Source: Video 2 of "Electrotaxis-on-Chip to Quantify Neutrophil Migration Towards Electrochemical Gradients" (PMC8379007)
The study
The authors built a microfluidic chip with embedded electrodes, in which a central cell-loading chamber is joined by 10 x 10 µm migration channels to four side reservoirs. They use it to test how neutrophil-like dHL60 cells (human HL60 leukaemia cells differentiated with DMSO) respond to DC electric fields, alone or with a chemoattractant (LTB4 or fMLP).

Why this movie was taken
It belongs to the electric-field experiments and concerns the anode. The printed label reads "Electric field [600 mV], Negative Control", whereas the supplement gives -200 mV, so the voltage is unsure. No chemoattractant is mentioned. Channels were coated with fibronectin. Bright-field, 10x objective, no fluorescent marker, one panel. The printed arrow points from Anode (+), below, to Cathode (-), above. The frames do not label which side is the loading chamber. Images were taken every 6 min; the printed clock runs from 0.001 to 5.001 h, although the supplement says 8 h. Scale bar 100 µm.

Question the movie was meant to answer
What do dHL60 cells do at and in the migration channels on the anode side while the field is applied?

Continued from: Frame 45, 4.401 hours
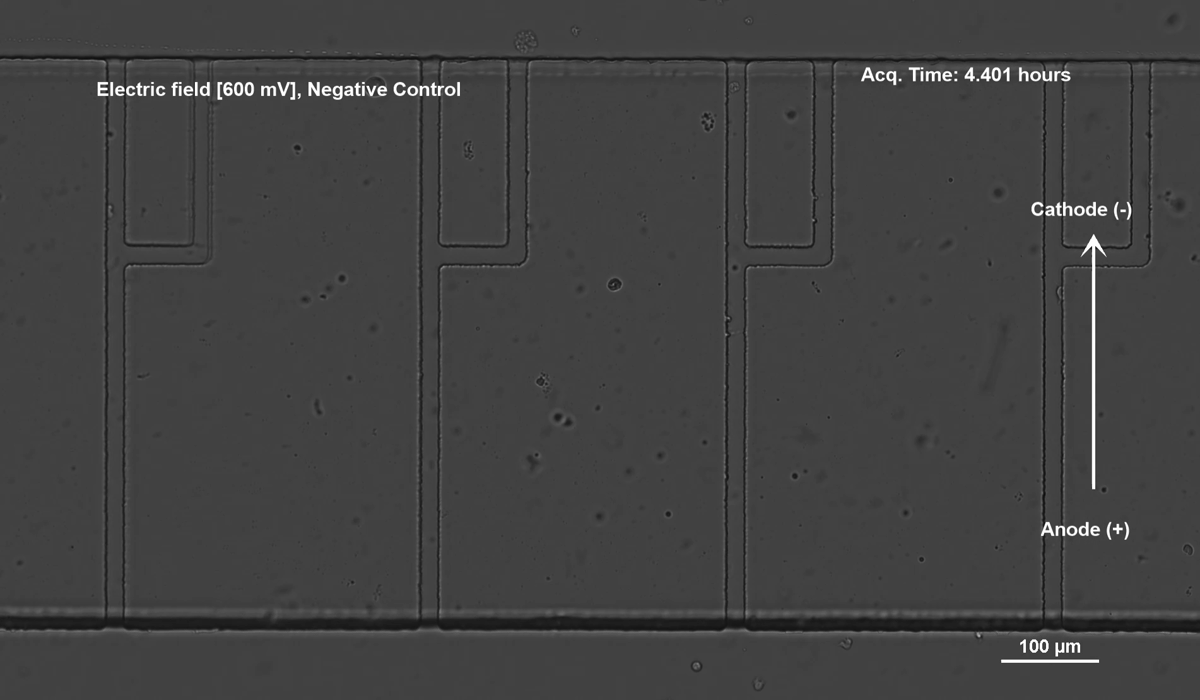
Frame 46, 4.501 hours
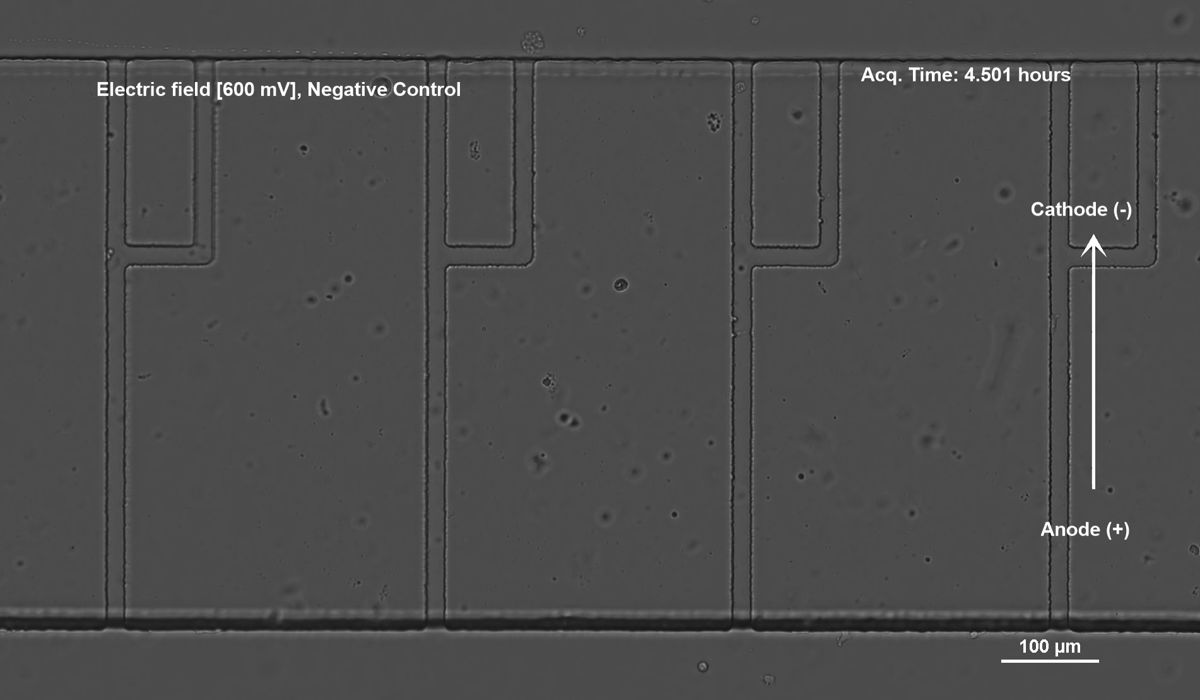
The dHL60 cell in the first channel is now heading anodeward, undoing its cathodeward turn. It moves about 45 µm along the wall back to the side-branch junction, averaging roughly 7-8 µm/min, and does not re-enter the branch in this interval. The pace fits an amoeboid burst, with confinement probably aligning the actin front and contractile rear. Flow or electrically driven drift of a passive body could look similar, but neither easily explains why the same cell went the other way 12-18 min earlier.

The fourth-channel cell is about 30 µm farther toward the anode, faint and drawn out along the wall, at about 5 µm/min. Both cells now move anodeward, but only the fourth-channel cell has kept one heading. The third-channel body stays put.

On the anode side, the cells near the wall are faint or have slid along it, while the long-stationary cell holds. These runs go against the cathodal bias reported for neutrophils elsewhere, but two cells do not establish field guidance.

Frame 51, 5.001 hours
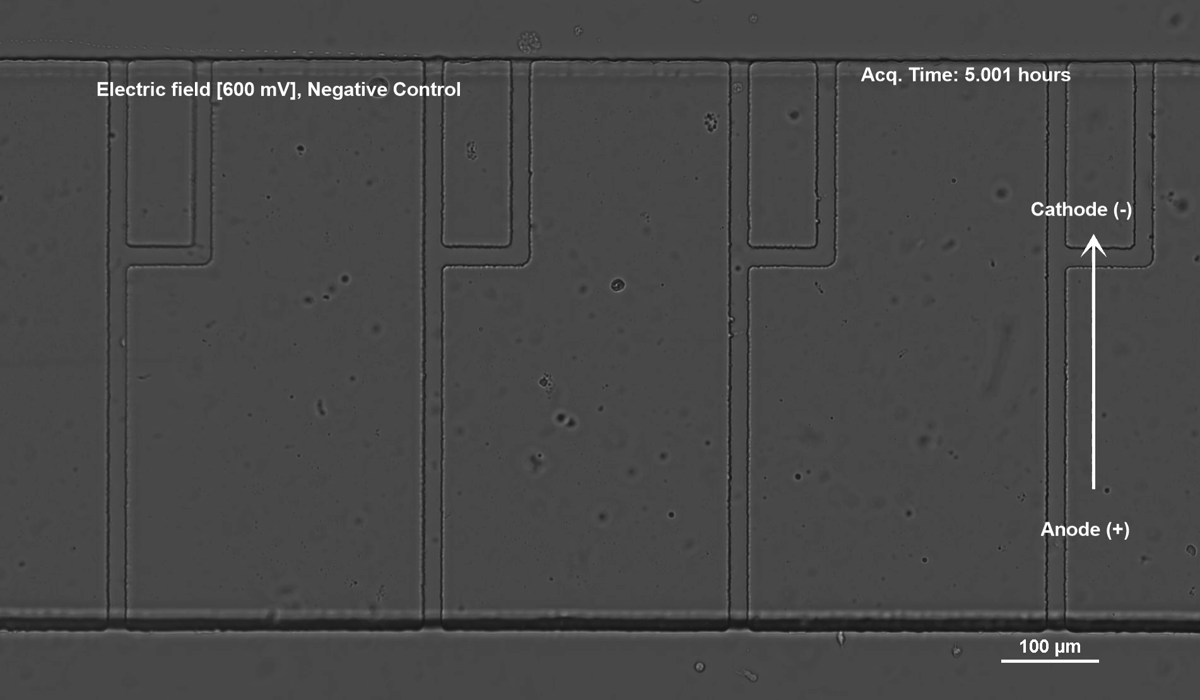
Two dHL60 cells now travel anodeward through separate straight channels, one steadily and one in steps. The first-channel cell covers about 85-90 µm beyond its junction, running at roughly 7 µm/min, pausing, advancing again and pausing on the opposite wall. Such stop-and-go movement fits repeated renewal of an actin front with rear contraction.

The fourth-channel cell advances about 160 µm in 24 min to 4.901 h, at 6-7 µm/min, changing from a compact to a forked outline as it goes, and is then mostly hidden by the printed label. It has come down most of the channel from the cathode-side end without a reversal, in about an hour.

One advancing while the other pauses argues against shared steady flow, and the changing outlines make passive drift unlikely, though local flow may still add to the movement. On the anode side, a cell reaches the wall and stays there, an elongated one lies nearby, and none clearly enters a channel. The long-stationary cell and third-channel body stay put.

Both channel cells entered from the cathode side, so an anodeward run is also simply the way onward. Confined persistence could produce it without any field, and the first cell's earlier reversals show that its heading is not fixed. Two cells cannot establish electrotaxis.

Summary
DMSO-differentiated HL60 cells crawl by coupling actin assembly at the front to myosin contraction at the rear (known from other work); channel walls confine this to one axis. Here, some cells changed shape and moved in bursts through both chambers from the first half hour, with differing headings, while others rested. The first entry came at 1.801 h, when a cell that had run along the cathode-side wall went into the first side branch. It crawled anodeward to the bend, reached the junction (2.701 h), wavered, shuttled along the cross-arm, tried the cathodeward arm (4.201-4.301 h), then ran anodeward (4.401-5.001 h). A second cell went into the fourth channel from the cathode side by 3.901 h and ran anodeward at about 6 µm/min without turning. The recording continues to 8.001 h: the second cell comes out on the anode side at 5.301 h, whereas the first turns back and is still near its junction at the end. An immobile granular body sits in the third channel from the opening frame, probably a non-motile or dead cell.

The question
Partly. On the anode side, cells crawl, round up and touch the channel wall (for example 2.001 and 3.101 h), but none clearly enters a channel from there. Through the channels, movement toward the anode is rare but real: one cell crosses completely, one shuttles without crossing, and a third is heading anodeward in the fourth channel late on (7.501-7.901 h). This does not support simple cathodal attraction, and it qualifies the supplement's statement that cells do not migrate toward the anode. In the companion cathode recording, the forked channel ends face the crowded cell chamber and many cells enter there, so the cathode-side chamber here is probably the loading side and the anode the far reservoir. Far fewer cells lie in this movie's chambers, so the two cannot be compared as rates. Electrotaxis is not established: there are too few cells, this movie has no field-off comparison, and the voltage and the "Negative Control" label are uncertain.

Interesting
1. The first-channel cell kept reversing at its junction, taking the cross-arm, the cathodeward arm and the anodeward arm in turn. Competing actin fronts could explain this; HL60 cells at forks resolve such competition late (PMC10150694). I am confident of the reversals, less so of the cause; image F-actin and myosin, with tracer beads, while reversing the field.

2. Cells reached the walls on both sides, but entries were few and all seen entries came from the cathode side. That end has twice as many openings, because of the side branches, so geometry could account for it. Entry may also be limited by nuclear squeezing or front stability. Vary channel width and fibronectin, flip the polarity, label nuclei, and inhibit Arp2/3 or myosin II.

3. A rounded cathode-side cell rested for about 3.4 h, then spread a broad front and crawled away, while a rounded anode-side cell never moved. Resting can therefore be reversible, though uneven differentiation, adhesion or death may hold others. Combine a viability dye and CD11b staining with tracking, then add fMLP to see whether resting cells can be recruited.

